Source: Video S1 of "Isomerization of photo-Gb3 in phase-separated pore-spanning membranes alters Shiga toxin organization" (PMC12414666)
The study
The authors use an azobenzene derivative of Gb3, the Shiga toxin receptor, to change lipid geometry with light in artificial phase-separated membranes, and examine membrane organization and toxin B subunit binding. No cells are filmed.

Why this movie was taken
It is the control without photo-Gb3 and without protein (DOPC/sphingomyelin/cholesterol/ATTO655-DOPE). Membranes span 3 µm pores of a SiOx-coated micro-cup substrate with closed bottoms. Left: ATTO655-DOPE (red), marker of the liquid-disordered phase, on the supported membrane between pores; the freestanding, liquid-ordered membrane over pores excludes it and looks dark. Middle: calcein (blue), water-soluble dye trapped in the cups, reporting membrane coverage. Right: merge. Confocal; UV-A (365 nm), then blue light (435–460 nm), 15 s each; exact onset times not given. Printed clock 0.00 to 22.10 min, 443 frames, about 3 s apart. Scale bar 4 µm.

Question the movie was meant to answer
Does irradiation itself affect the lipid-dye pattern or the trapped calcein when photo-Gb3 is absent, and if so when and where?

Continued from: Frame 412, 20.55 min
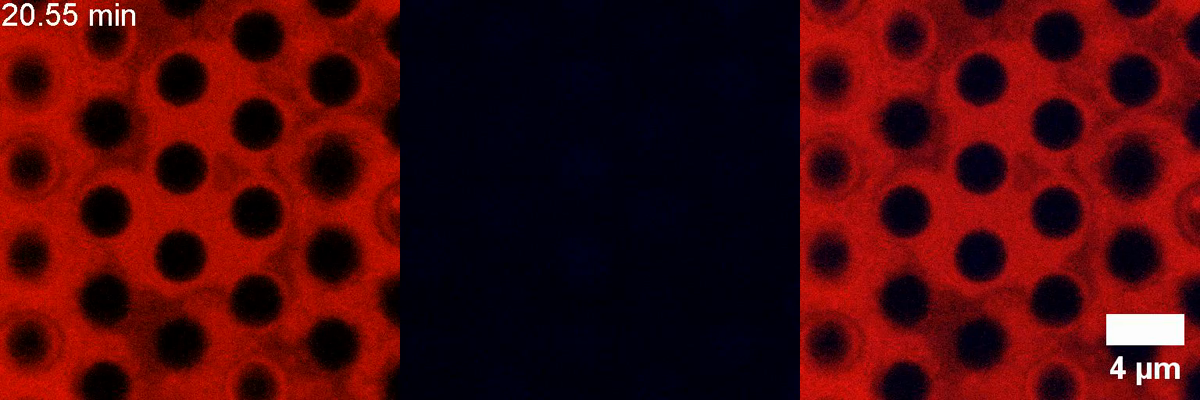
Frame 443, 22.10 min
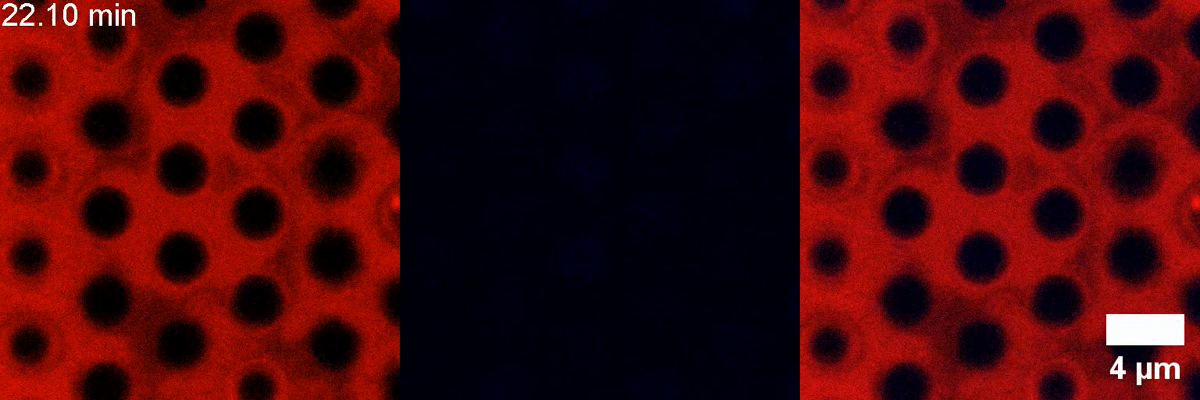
The membrane ends the recording with its phases still sorted by support, ten minutes after the presumed blue pulse. ATTO655-DOPE fills the supported sheet and stays out of the central pores. The dark centres along one side become crisp again, and the lipid spot at the ringed pore on the opposite edge brightens. Both have come and gone before, so focus drift remains likelier than domain remodelling or aggregate growth. Calcein stays barely above background.

As a control, the movie shows both dyes stepping at the presumed pulses. Calcein drops across the field, by about 12 to 18% at the first and 75 to 90% at the second, without recovery. ATTO655-DOPE instead brightens, by about 5 and 14%, together with a focus shift, and fades again within minutes. The marker's distribution shows no matching step: it never fills the spans, and the supported patches stay put. Without photo-Gb3, irradiation and any slight lipid oxidation therefore do not visibly rearrange the phases. One pore with a graded rim did slowly lose its inner fringe of marker, without a clear link to either pulse. The limit is sealing: calcein loss alone cannot be read as leakage here, and after the second pulse an intact ordered span and an open pore look alike.

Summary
This cell-free membrane sorts its lipids by support. Disordered lipid carrying ATTO655-DOPE fills the sheet on the solid substrate, while ordered lipid, which excludes the marker, probably spans the closed, calcein-filled cups. One cup at the edge of the field is nearly empty from the start. The pattern lasts from 0.00 to 22.10 min. Lipids should have ample time to cross the pores, so it probably reflects a steady partition between free and supported membrane.

Calcein fades gradually from the start. Cups cut by the edge of the field fade about half as fast as most whole ones, which points to scan bleaching, with slow leakage possible. It drops by 12 to 18% across the field at 2.05 min, presumably with UV-A, then fades unequally: by 10.50 min most cups keep 20 to 30% of their signal and the central ones 30 to 45%. At 12.10 min 75 to 90% of the remainder goes, presumably with the blue pulse, and it never recovers. Bleaching fits best. ATTO655-DOPE brightens at both steps, by about 5 and 14%, then dims again. Pore rims shift at the same moments and relax over minutes, and also fluctuate between pulses, as focus changes would produce.

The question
Partly answered. The phase pattern does not visibly rearrange: comparing 2.00 with 2.10 min and 12.05 with 12.15 min, ATTO655-DOPE stays in the sheet and out of the central pores, and 14.95 to 22.10 min shows no delayed field-wide change. Its brightness does step up, though. Focus explains much of the first rise. The second exceeds what sharpness predicts; lipid exchange during a pause in scanning, or revived dye, could add to it. In the companion recording, described as containing photo-Gb3, the marker instead dims by about 6% at the first disc, so the direction is not a consistent effect of light.

Trapped calcein drops in cups across the field at 2.05 and 12.10 min. At the first pulse, edge-cut cups lose at least as large a share as whole ones, as expected if the pulse lights entire cups. Calcein loss alone therefore cannot be read as leakage. Pulse identity is inferred from the discs, sealing cannot be judged after 12.10 min, and the absence of photo-Gb3 is not shown in the frames.

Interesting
1. Five bright cups at the centre fade about half as fast as most others and lie under the brightest, most even part of the supported sheet. In related systems a membrane patch derives from one giant vesicle (PMC8071798), so they may share one patch that sealed earlier over more concentrated, partly self-quenched dye; tighter sealing alone may not suffice. A cup along the side with hazy pores starts as bright but fades faster. Confidence: high for the difference, low for the cause. Test: vary scan dose and loading concentration, or bleach single cups and look for refilling.

2. Fainter patches in the supported sheet barely move in 22 min. They may be seams between patches, pinned ordered domains, or uneven coverage. Confidence: high for immobility, low for identity. Test: add an ordered-phase marker, measure recovery after bleaching inside patches, and warm past the mixing temperature.

3. One pore with a broad, graded rim slowly loses its inner fringe of ATTO655-DOPE; its dark zone widens from about 2.5 to 2.8 µm, while most central pores change by a few hundredths of a micrometre. The ordered domain may spread, trapped disordered lipid may bleach, or the membrane may change height. Confidence: moderate for a local change, low for which. Test: z-stacks over time, and the same pore without scanning between end points.

